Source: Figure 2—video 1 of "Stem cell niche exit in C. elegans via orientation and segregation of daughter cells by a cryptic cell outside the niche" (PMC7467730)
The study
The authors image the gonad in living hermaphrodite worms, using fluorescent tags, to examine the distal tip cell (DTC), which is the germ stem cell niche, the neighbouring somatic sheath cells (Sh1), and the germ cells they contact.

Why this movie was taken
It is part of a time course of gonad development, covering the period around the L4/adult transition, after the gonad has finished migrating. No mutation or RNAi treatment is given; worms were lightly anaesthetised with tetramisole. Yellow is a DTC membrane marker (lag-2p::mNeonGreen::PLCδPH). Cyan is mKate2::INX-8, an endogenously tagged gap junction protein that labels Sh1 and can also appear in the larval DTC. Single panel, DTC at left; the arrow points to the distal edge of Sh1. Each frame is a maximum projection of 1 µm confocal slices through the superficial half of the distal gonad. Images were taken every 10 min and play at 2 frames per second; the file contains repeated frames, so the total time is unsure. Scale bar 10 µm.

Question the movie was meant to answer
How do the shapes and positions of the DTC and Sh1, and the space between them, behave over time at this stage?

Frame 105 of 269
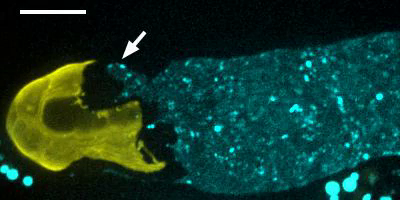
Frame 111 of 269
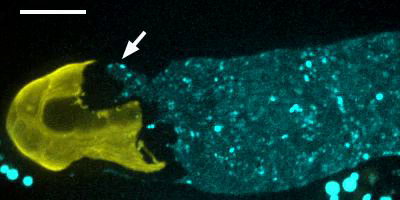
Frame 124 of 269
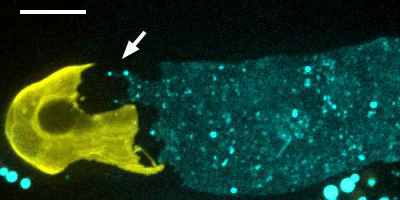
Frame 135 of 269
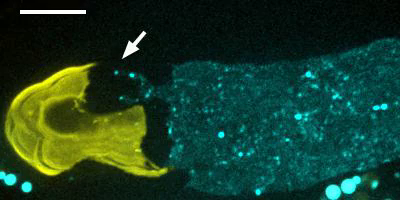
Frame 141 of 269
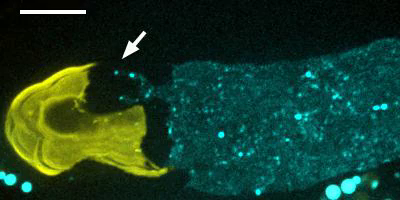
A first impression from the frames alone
Sh1's broad sheet withdraws but leaves INX-8 puncta and thin prongs pinned ahead of it, then refills along them. Seen: the rounded Sh1 lobe of frames 75-97 shrinks to a puncta-studded arm (105), a C-shaped arc on a faint stalk (135-141), a refilled lobe (152), then a fork with a visible INX-8 filament (195-229). The leading puncta keep roughly their reach while the sheet behind them retreats and returns. Inference: Sh1 keeps discrete attachments, perhaps innexin plaques on one germ cell about 4 µm wide, and these set where the sheet can re-extend. The border would then move cell by cell, not as a smooth front. Alternatives: the arm belongs to the second cell of the Sh1 pair, or continuous membrane is there but too thin to detect.

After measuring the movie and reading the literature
Sheath edge withdraws but leaves dotted prongs
In one worm, the broad edge of a sheath cell near the germ stem cell niche withdrew twice, each time leaving two prongs dotted with gap-junction protein ahead of it, but the prongs were only loosely held in place and did not clearly set where the sheet regrew.

Sh1 is a thin somatic cell that covers germ cells as they leave the distal tip cell (DTC) niche. The first reader saw its margin withdraw near the DTC's upper lobe, leave INX-8 puncta and prongs pinned ahead, and refill along them. Pinning, germ cell borders and Sh1 identity of the puncta cannot be tested here: there is no germ cell or independent Sh1 marker and no perturbation. All counts come from one animal.

The file holds 18 distinct images, 170 min at the stated interval. Withdrawal and fork are real. Between the prong tips, INX-8 falls from 0.58 of sheet level at 60 min to 0.08 at 70 min and stays at 0.00-0.11, while a control patch of sheet holds at 0.70-0.87. Two puncta-tipped prongs, 3.9-5.7 um apart, are present in 11 of 11 later images, and by 120-150 min are filaments joined to the sheet.

Two parts of the account fail. The lobe did not refill at frame 152: area rose from 9.8 to 15.6 um2 but the space between the prongs stayed empty. The one complete refill was earlier: empty at 30-40 min, full at 50-60, empty again at 70, with similar two-pronged geometry before and after. In that refill the sheet went past the puncta. Second, only the lower tip is nearly fixed along the axis (range 1.4 um in 100 min). The upper ends 3.3 um more proximal, near the sheet's estimated 4 um drift, and tracks its edge (r=0.68). Tip steps overlap those of bright sheet puncta, so pinning is not shown.

My reading, inferred, is that lamella over one germ cell's face comes and goes while strips in the grooves beside it last longer. Temporary attachment is possible; puncta determining where the sheet returns is not supported (1 of 1 refill overran them; 0 of 11 later images filled). Faint membrane, DTC-borne lower puncta, focal clipping and the second Sh1 cell remain possible; colour cannot settle DTC origin.

The source paper reports margins moving back and forth in 12 of 13 cases, suggests local cues, and prints stills of this movie with puncta ahead of the initial edge, and strings of retracted Sh1 after cofilin RNAi. Tolkin et al. proposed that sheath gap junctions act as dynamic, removable rivets, and found this mKate2::INX-8 allele antimorphic. The idea is therefore in print, and the tag may alter adhesion.

The four other movies cannot test it. What is left as new is modest: one live example of puncta-rich prongs outlasting two withdrawals.

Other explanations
1. Membrane present but too faint. From t=70 the fork interior is 0.00-0.14 of sheet level, in most images no higher than the distal control, though at t=170 it is 0.14 against 0.04. Membrane as innexin-rich as the sheet is excluded; innexin-poor membrane is not. About 15% that a substantial sheet is hidden.

2. Leading puncta lie in the DTC, or are INX-8 left on germ cells. The paper says INX-8 labels the larval DTC and some DTC processes. For: the lower prong runs beside the DTC lobe and, like the DTC, hardly moves along the axis. Against: by t=120-150 both prongs are filaments joined to the sheet and no yellow process is resolved under them. Red/blue ratios of leading puncta (0.28-0.79) are mostly above the sheet median (0.28), which counts towards DTC signal, but simulated pure-cyan small dots after chroma subsampling give 0.35-0.74 for most placements at small sizes, so colour cannot decide. About 20% for some lower puncta, under 10% for the whole fork.

3. Clipped or shifted focal planes: a cell crown lost from the projection would leave a rim. For: superficial-half projections, 1 um slices, drifting animals, and DTC interior texture changes over time. Against: the sheet elsewhere stays continuous. No depth data to test it. About 10%.

4. The arm belongs to the second Sh1 cell. Against: a stalk joins the fork to the superficial sheet from t=70. One colour labels both cells, so not excluded. About 10%.

5. Peculiarity of the tag: mKate2::INX-8 (qy78) is reported as a dominant antimorph that shifts Sh1 distally (PMC9473689), so puncta and adhesion may be abnormal. This limits how far the result generalises.

Alternatives overlap, so figures do not sum to 100%.

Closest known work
Nearest for the observation: PMC7467730 (source; opened, passages and figures). Same movie, same back-and-forth margin, strings of retracted Sh1 under cofilin RNAi. Differs: no tracking of puncta or prongs, no anchor idea found.

Nearest for the idea: PMC9473689 (Tolkin 2022; opened, passages). Sh1 extends filopodia distally and presumably forms new gap junctions with incoming germ cells; junctions may act 'like regularly spaced rivets, albeit dynamic and removeable ones'. This is essentially the first reader's idea, offered as discussion. Differs: no time-lapse of puncta ahead of a withdrawing sheet in the passages read. It also reports that qy78 is antimorphic and moves Sh1 distally.

PMC9467509 (Li 2022; opened, passages): Sh1 position is dynamic; a CED-1::GFP sheath has a frilly edge with small thin distal protrusions. No puncta anchoring in the passages read.

PMC7486116 and PMC7763923: search entries only, not opened.

Left as new: a time course, in one animal, of two puncta-tipped prongs outlasting two withdrawals of the sheet between them.

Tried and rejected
Nearest-neighbour stability of all sheet puncta as a baseline for 'pinned': median 0.76 um against 0.82 um for random points, so puncta are too dense at 10 min to link and it gives no null; bright sheet puncta step 0.6-1.8 um, overlapping the tips. First edge-finding script failed on the notch geometry and was replaced. Red/blue ratio as a test for DTC origin: undecidable after chroma subsampling. Other movies for repetition: nuclei or DTC puncta share the Sh1 colour. Bleaching as cause: rejected, the normalised sheet control shows no matching change. A literature search for retraction fibres guiding re-extension gave only loosely related cell-migration papers.

